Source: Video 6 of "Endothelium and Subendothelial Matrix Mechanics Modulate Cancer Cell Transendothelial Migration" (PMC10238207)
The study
The authors grow a monolayer of human umbilical vein endothelial cells on a thin collagen gel, add MDA-MB-231 human breast cancer cells on top, and use live confocal imaging to study the mechanics of tumour cell extravasation. They compare gels of different stiffness and porosity, longer endothelial culture, and RhoA knockdown in the endothelial cells.

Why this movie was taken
It appears to belong to a set of videos used to follow tumour cells and track collagen displacement. Which gel or endothelial condition it shows is not stated, and could be control or one of the perturbations. By the paper's colour scheme, green is tumour cell LifeAct (F-actin), magenta is endothelial LifeAct (F-actin), and red is fluorescently labelled collagen fibres. The large panel is an xy view; the narrow right and bottom panels appear to be side views through the stack. The thin white and yellow lines are overlays, not structures. The printed clock runs from 0 to 135 min over 10 frames, about 15 min apart. No scale bar.

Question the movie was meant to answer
How do the shape and position of the tumour cells, relative to the endothelium and collagen, change over time, if at all?

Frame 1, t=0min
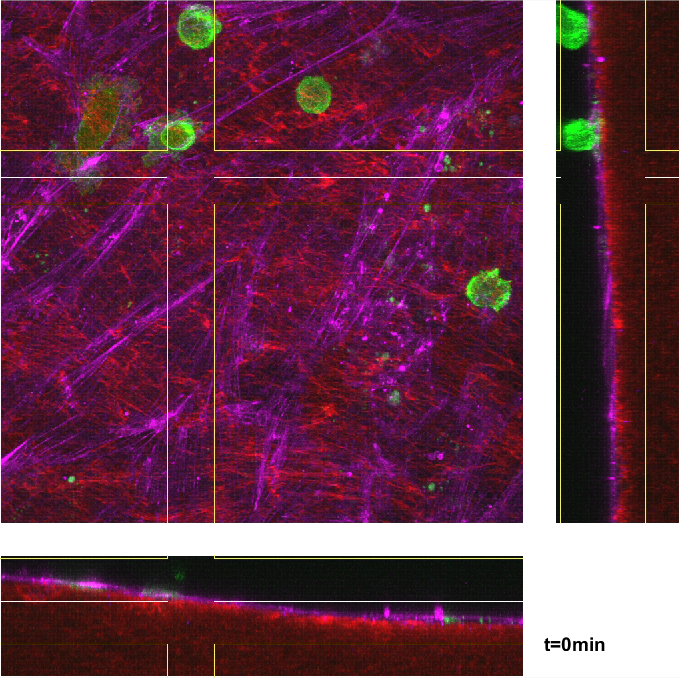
An endothelial monolayer on collagen models the vessel wall, and breast cancer cells placed on its free side must attach, open a gap through or between endothelial cells, and spread into the matrix beneath. Tumour actin drives protrusion and pulling, while endothelial actomyosin tension, which depends partly on RhoA, helps set how strongly the barrier resists. The labelled fibres can report forces that reach the gel, so the movie tests whether tumour cells change shape and depth, and whether collagen moves with them.

At time zero the tumour cells are at different stages. Several are still round, with LifeAct concentrated in the cortex, and the side view shows two standing above the endothelium. The lower of these has already begun to breach the layer: a small oval hole in endothelial LifeAct lies under its body, and a spread skirt of tumour actin reaches beyond the hole, where it overlaps endothelial fibres. Its broad, flat neighbour fills a hole several times larger, with endothelial bundles bowed around the rim, so it is already incorporated. Round cells without a skirt have no such hole beneath them, so this is not shading by the tumour cell. The far rounded cell has a jagged, ruffling or blebbing edge. The endothelial cells carry long stress fibres, indicating a contractile, adherent layer, and the collagen below forms a continuous bed with no obvious deep invasion.

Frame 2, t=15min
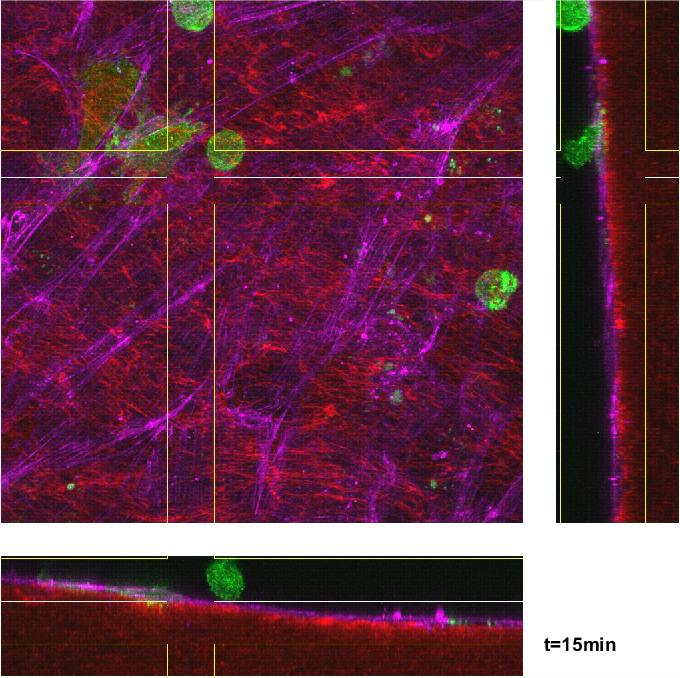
The engaged tumour cell has switched from standing on the endothelium to spreading into it. Its rounded body is no longer at that site, replaced by a broad, elongated LifeAct sheet with ragged protrusions, so the cell has flattened as its actin pushed outward along the layer. The hole it occupies in the endothelial actin has grown about 2.6-fold in area, and the one around its broad neighbour about 1.6-fold, with endothelial bundles curving along both rims. Tumour protrusion, endothelial retraction or both could widen them. The side views place the sheet within the endothelial band, with some tumour signal overlapping the top of the collagen, so protrusions have probably passed the endothelium.

The round cell now beside it stands on the layer without spreading and is most likely the unattached cell that has vanished from its earlier place, having rolled or drifted. At 15 min intervals its identity is a guess.

The far rounded cell concentrates actin in lobes on one side, probably blebs, but has not spread. The collagen surface shows no clear large displacement.

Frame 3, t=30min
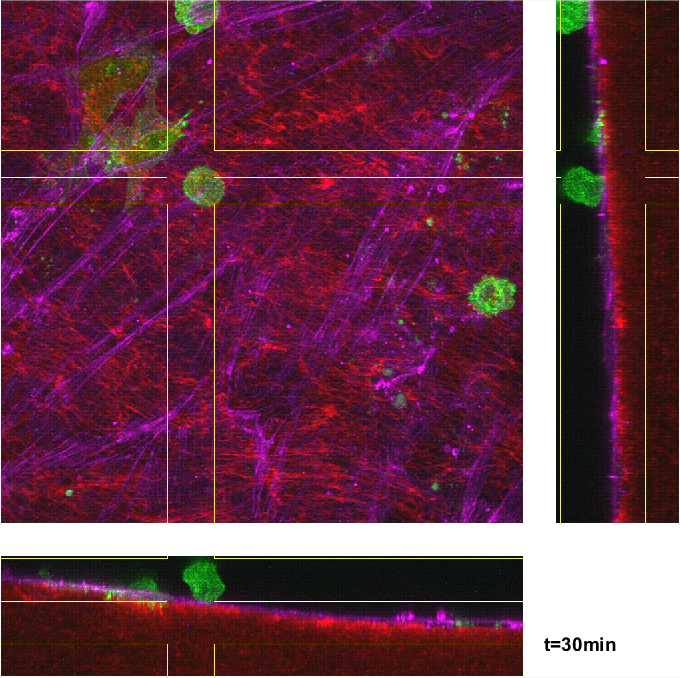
The tumour cells are still splitting into two behaviours: one pair is anchored in the endothelium, while the rounded cells remain on top. The round cell beside the spread one has shifted by about its own diameter without flattening. This supports the earlier guess of rolling or drifting on weak adhesions, although the side views show its base touching the endothelium.

The spread cell has drawn in the tip that pointed toward that round cell and now ends in a shorter, spiky edge. Its LifeAct looks thicker in the side view, partly mounded above the endothelium and partly overlapping the collagen surface. It is probably remodelling its protrusions by actin turnover and contraction rather than steadily sinking. Endothelial bundles still run over or along its broad neighbour, consistent with intercalation.

The far rounded cell has changed from lobes on one side to lobes all round, which suggests continued cortical blebbing without stable polarity. Endothelial stress fibres persist, and the collagen shows no clear large displacement.

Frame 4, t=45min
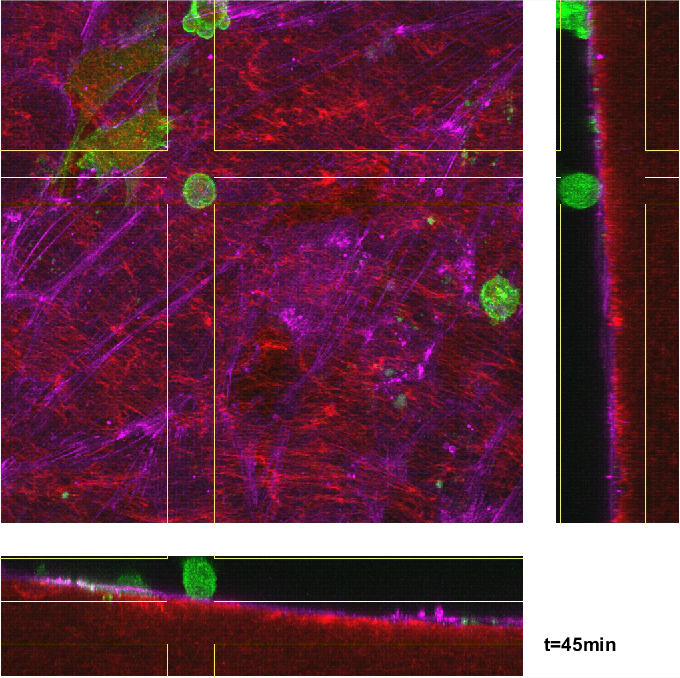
The endothelium is now opening and remodelling. In the middle of the monolayer one endothelial cell has lost its long stress fibres, gathered LifeAct into bright patches at its two ends, and left a sharp-edged gap beyond each end. Each gap has roughly the footprint of a round tumour cell. Collagen fibres are still present there, so the patches look dark because endothelial actin has gone. The cell has probably retracted its ends; no tumour cell sits over either gap, so direct invasion is an unlikely cause.

The endothelial holes around the two anchored tumour cells have also widened sharply and almost joined. The anchored cell has spread again, replacing its spiky narrow end with a broader sheet, and its mound above the endothelium is smaller and fainter.

Collagen has begun to shift. Relative to the gel far from the tumour cells, fibres a couple of cell diameters from this group have moved about a tenth of a round cell's diameter toward it, within a wider shift of that half of the gel. Tumour and endothelial contraction are both possible sources.

The round cell beside it has become smoother and barely moved. The far cell has lost most of its lobes, while the cell near the field edge has grown large, actin-rimmed blebs, consistent with changing cortical tension.

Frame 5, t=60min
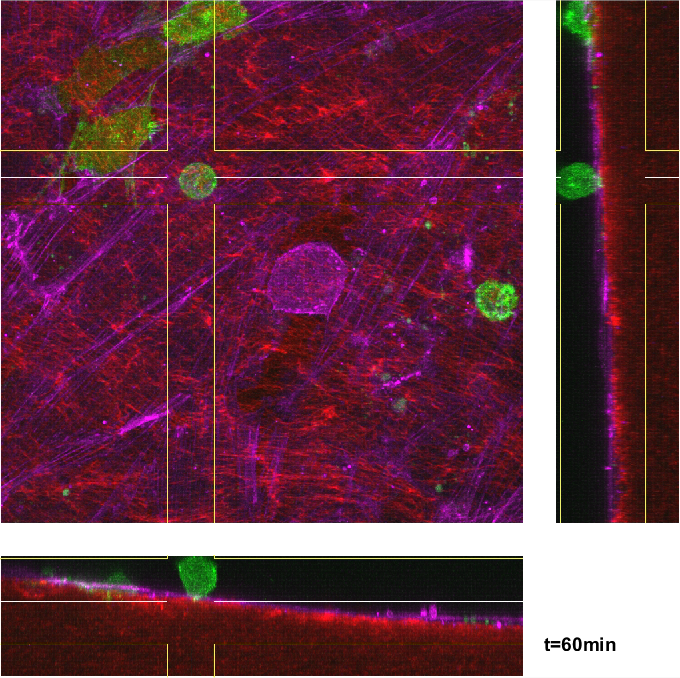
One endothelial cell has drawn itself together between the two gaps. Its LifeAct, diffuse and patchy at 45 min, now fills a compact, smooth-edged body with an actin-rich rim and one straight side. This supports the earlier retraction guess: the gaps mark areas its ends vacated, and collagen fibres remain visible on their floors. Mitotic rounding fits best, since it dissolves stress fibres and builds a cortical actin shell, but contraction or injury could look the same at a single time. No tumour cell has entered either gap.

The tumour cell near the field edge has gone from large blebs to a broad, elongated sheet. It now covers a hole in the endothelial actin and its side view shows tumour LifeAct overlapping the collagen surface below a mound, so it has begun to enter, not only to spread. The round cell beside the anchored one tapers to a narrow base overlapping endothelial LifeAct, suggesting firmer engagement, but no hole lies under it. The anchored cell has pulled its arms into thin tethers around a compact body that fills a hole nearly five times its area at 30 min.

The collagen nearby has been drawn further, by nearly a fifth of a round cell's diameter in all, relative to distant gel. No tumour cell reaches deep into it.

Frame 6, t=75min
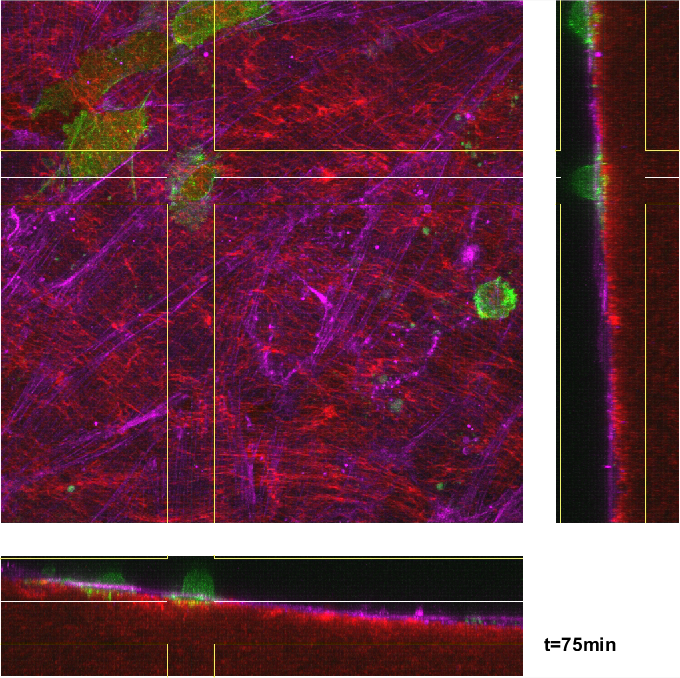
The round tumour cell has breached the endothelium. A sharp-edged oval hole, absent at 60 min, has opened in the endothelial actin under its dome, and a ragged LifeAct skirt reaches beyond the hole on several sides, overlapped by endothelial fibres. In the side views about half of its LifeAct in the imaged strip now lies below the endothelial line, against about a twentieth before, and its foot overlaps the collagen surface. Actin protrusions have probably passed through the hole and spread beneath the layer while the body waits above. This resembles the first cell's early spreading.

The compact endothelial cell has divided. Two flatter cells now lie side by side at its site, separated by a straight bright actin border that thickens into a wedge at one end, probably the new contact left by the cleavage furrow. This supports mitotic rounding at 60 min. As the daughters respread they have refilled nearly all of both gaps.

Beside the broad neighbour's lobe the endothelium has instead withdrawn, leaving a bare gap that the tumour cells cover only in part. The far round cell has a spikier rim but remains unspread.

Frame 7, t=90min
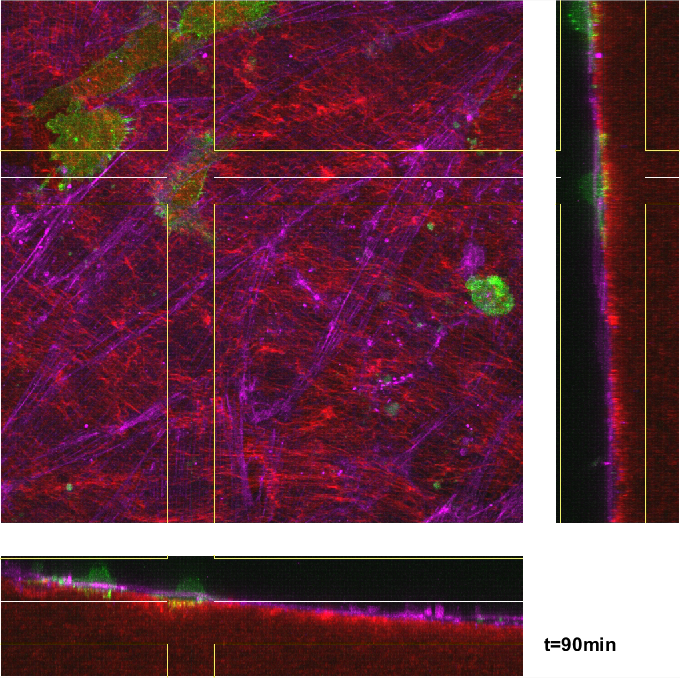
The newest spreading cell is converting from a symmetrical foot to a polarised, elongated shape. Its LifeAct skirt has drawn out at opposite ends, roughly along neighbouring endothelial stress fibres, which may guide it or mark a border it is prying apart. Its outline has lengthened by about a third, yet the hole in the endothelium has not grown, so the cell is spreading beneath the layer from a small opening. In the side views its dome is lower and fainter while nearly two thirds of its LifeAct in the imaged strip lies below the endothelial line. The remaining dome means entry is incomplete.

The anchored cell has withdrawn its long side spikes and shifted over part of the bare gap beside its neighbour, keeping a mound above the layer; it is exploiting a gap far wider than the newest cell's. That neighbour has narrowed into a straighter band.

Between the two endothelial daughters the actin wedge has shrunk to a short strand on their shared border, and straight bundles are replacing the punctate outlines, consistent with respreading and a maturing contact.

The far cell is oval and lobed but unspread. Collagen has moved further toward the tumour group: nearby fibres now sit about a quarter of a round cell's diameter from their starting place, relative to distant gel.

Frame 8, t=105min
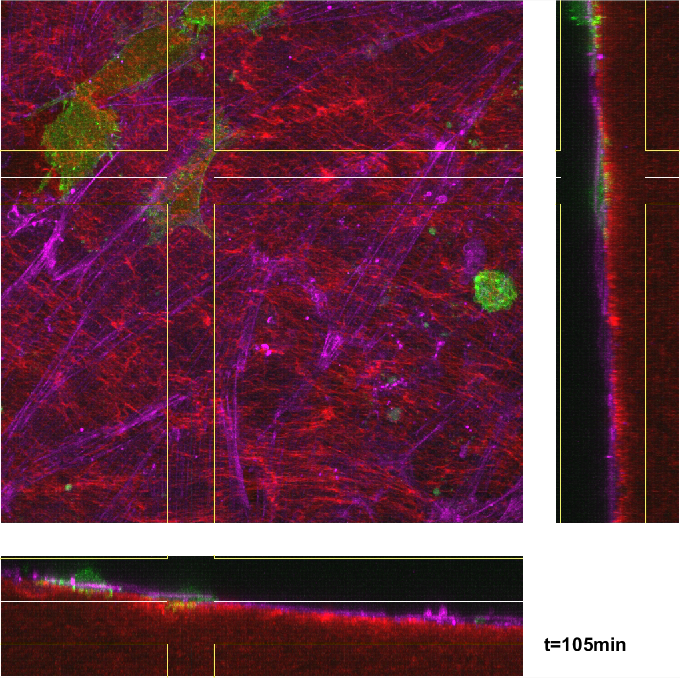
The newest spreading cell has almost finished flattening: its dome has collapsed to a thin remnant in both side views, while its foot persists as tumour LifeAct overlapping the collagen surface, beneath a continuous endothelial actin line in one view. About 70% of its LifeAct in the imaged strip now lies below that line, only about 30 min after its skirt appeared, so most of the cell has passed under the endothelium. A small hole remains where the remnant sits, much smaller than the cell. Its edges have become concave between drawn-out corners, as expected when contractile actin pulls between separate adhesions.

The endothelium has reorganised beside it. Diffuse parallel fibres have condensed into a straight bundle running to and along the tumour cell, meeting another at a bright, kinked node, probably a site of concentrated tension. Whether the tumour cell caused this is uncertain.

The anchored cell has broadened within its wide endothelial gap, but its mound remains. The far cell has rounded up again without spreading. Collagen has crept little further in this interval but stays displaced by about a quarter of a round cell's diameter near the tumour group. Fibres on its two flanks have moved inward, so the group is probably pulling, although the wider shift could come from the endothelium or beyond the field.

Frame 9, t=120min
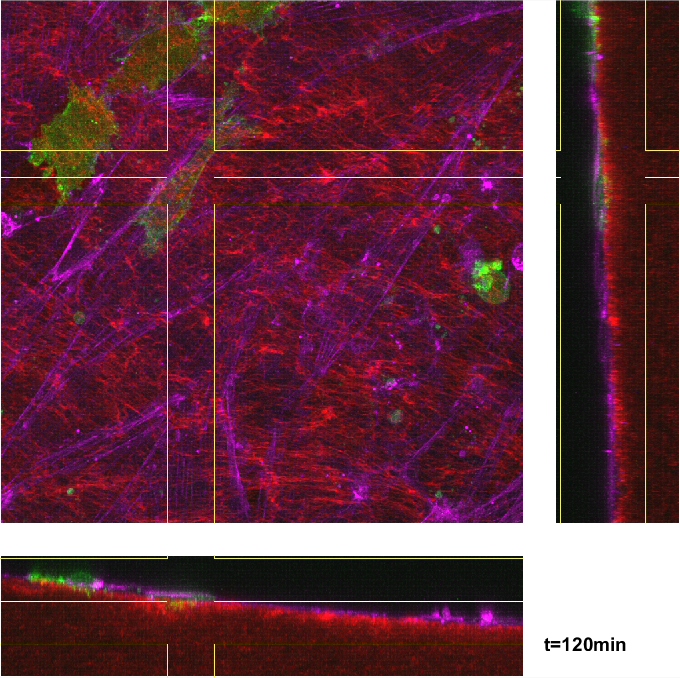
The newest spreading cell has moved from entry to elongation beneath the endothelium. The small hole through which it entered has closed in the endothelial actin, so the layer appears to have resealed over it within about 45 min of the hole being seen. It has withdrawn its trailing corner and narrowed against the straight endothelial bundle, while its far end now forks into thin protrusions, so actin probably pushes at that end as contraction releases adhesions along the side. The side views show only a thin remnant above the layer and tumour LifeAct overlapping the collagen surface, but no deeper, so the cell is spreading along the interface rather than invading the gel.

The anchored cell has lost its side spikes and pushed lobes toward the bare gap, which stays open beside it; its mound is lower and broader, but still above the layer. Its broad neighbour has pulled in its long tail, opening space between them.

The kinked endothelial node has lost much of its thick side arm, suggesting partial release of tension, while the bundle beside the newest cell persists. The far cell has gathered actin into lobes on one side again, without spreading. Collagen fibres hold their displaced positions, with little further movement.

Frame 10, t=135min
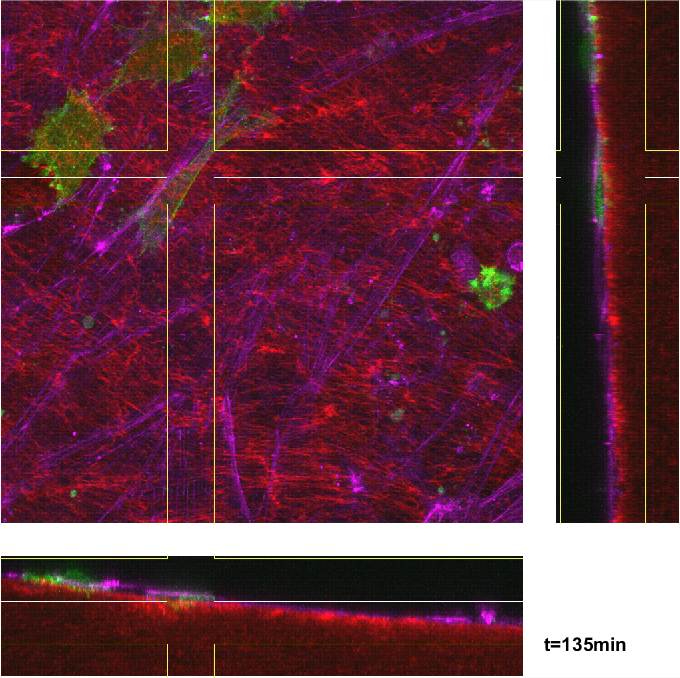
The newest spreading cell ends the movie as a thin, polarised cell beneath the endothelium. Endothelial actin is continuous over it, and in side view is lifted off the collagen with tumour LifeAct filling the space between. The cell is now about five round-cell diameters long. Its far end has fanned out further, and endothelial filaments cross the fan. LifeAct has sharpened into a straight line along its free edge, probably a contractile cable strung between adhesions. No dome remains, and there is no deeper entry into the gel.

The endothelium beside it has partly let go. The kinked node and its thick arm are gone, and the bundle now ends in a bright clump closer to the tumour cell, with only thin fibres beyond. An endothelial anchorage probably released and its actin recoiled, extending the tension loss seen at 120 min; whether the tumour cell's pull caused it is unclear.

The anchored cell keeps its mound inside a gap it does not completely fill, and the far cell is lobed all round and unspread, so entry remains asynchronous. Across much of the displaced region collagen has eased partly back, consistent with lower tension, while fibres behind the newest cell keep their displacement. The timing fits the lost node but does not prove a link.

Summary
Tumour cells cross the endothelial layer by adhering, opening a hole in it, pushing an actin-rich foot through and then drawing in the rest of the cell. Endothelial actomyosin probably sets how much force that takes. Here the tumour cells did this asynchronously. At 0 min a broad, flat cell and a skirted round cell already occupied holes in the endothelial actin, while others were round on top. The skirted cell flattened by 15 min and its hole widened, but it kept a mound above the layer at 135 min. Another round cell, possibly arrived by drifting, stayed on top until 60 min, opened a hole and spread a foot by 75 min, and was mostly below the endothelium by 105 min. The hole had closed by 120 min, and at 135 min the cell was thin and elongated beneath the layer. The cell near the field edge entered from 60 min, while the far cell stayed round and lobed. An endothelial cell rounded up by 60 min and had divided by 75 min, opening gaps that its daughters refilled. From 45 min collagen shifted near the tumour group.

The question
Yes, for some cells. The clearest case is a sphere on top at 30 min, a dome with a foot through a hole at 75 min, and a sheet under continuous endothelial actin at 135 min. The share of its LifeAct above the endothelial line, within the side-view strip, fell from about 95% at 60 min to about 30% at 105 min. Its signal overlaps the collagen surface but goes no deeper. The anchored cell instead sits in a wide gap between endothelial cells, and the far cell never spreads. Relative to distant gel, fibres near the group moved by about a quarter of a round cell's diameter by 90 min, inward from both flanks, and partly relaxed across much of the region by 135 min. Tumour pulling probably contributes, but endothelial contraction or a wider gel shift could too. Without a stated condition or a comparison the movie cannot show what gel stiffness, porosity or RhoA does.

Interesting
First, two entry modes occur side by side. The newest cell slips under through a small hole that reseals; the anchored cell fills a widening gap that stays partly bare. In another study on HUVEC monolayers, MDA-MB-231 cells took 40 to 60 min to incorporate, spreading between displaced endothelial cells rather than under them [PMC4183660]. The difference here is clear, its cause unknown. VE-cadherin and nuclear labels would show whether junctions or nuclear passage decide.

Second, the newest cell elongates along endothelial bundles (90–135 min) while a kinked endothelial node nearby thickens, then disappears, and collagen partly relaxes. The tumour cell may follow these bundles, or its pull may help release an anchorage. Laser-cutting bundles while tracking fibres would test both.

Third, endothelial division opens gaps as large as a round tumour cell, which no tumour cell entered before they closed within about 30 to 45 min. A mechanical model predicts that endothelial gaps also form spontaneously [PMC6497229]. Whether division gaps ever serve as entry sites needs a histone label, many divisions and one-minute intervals.

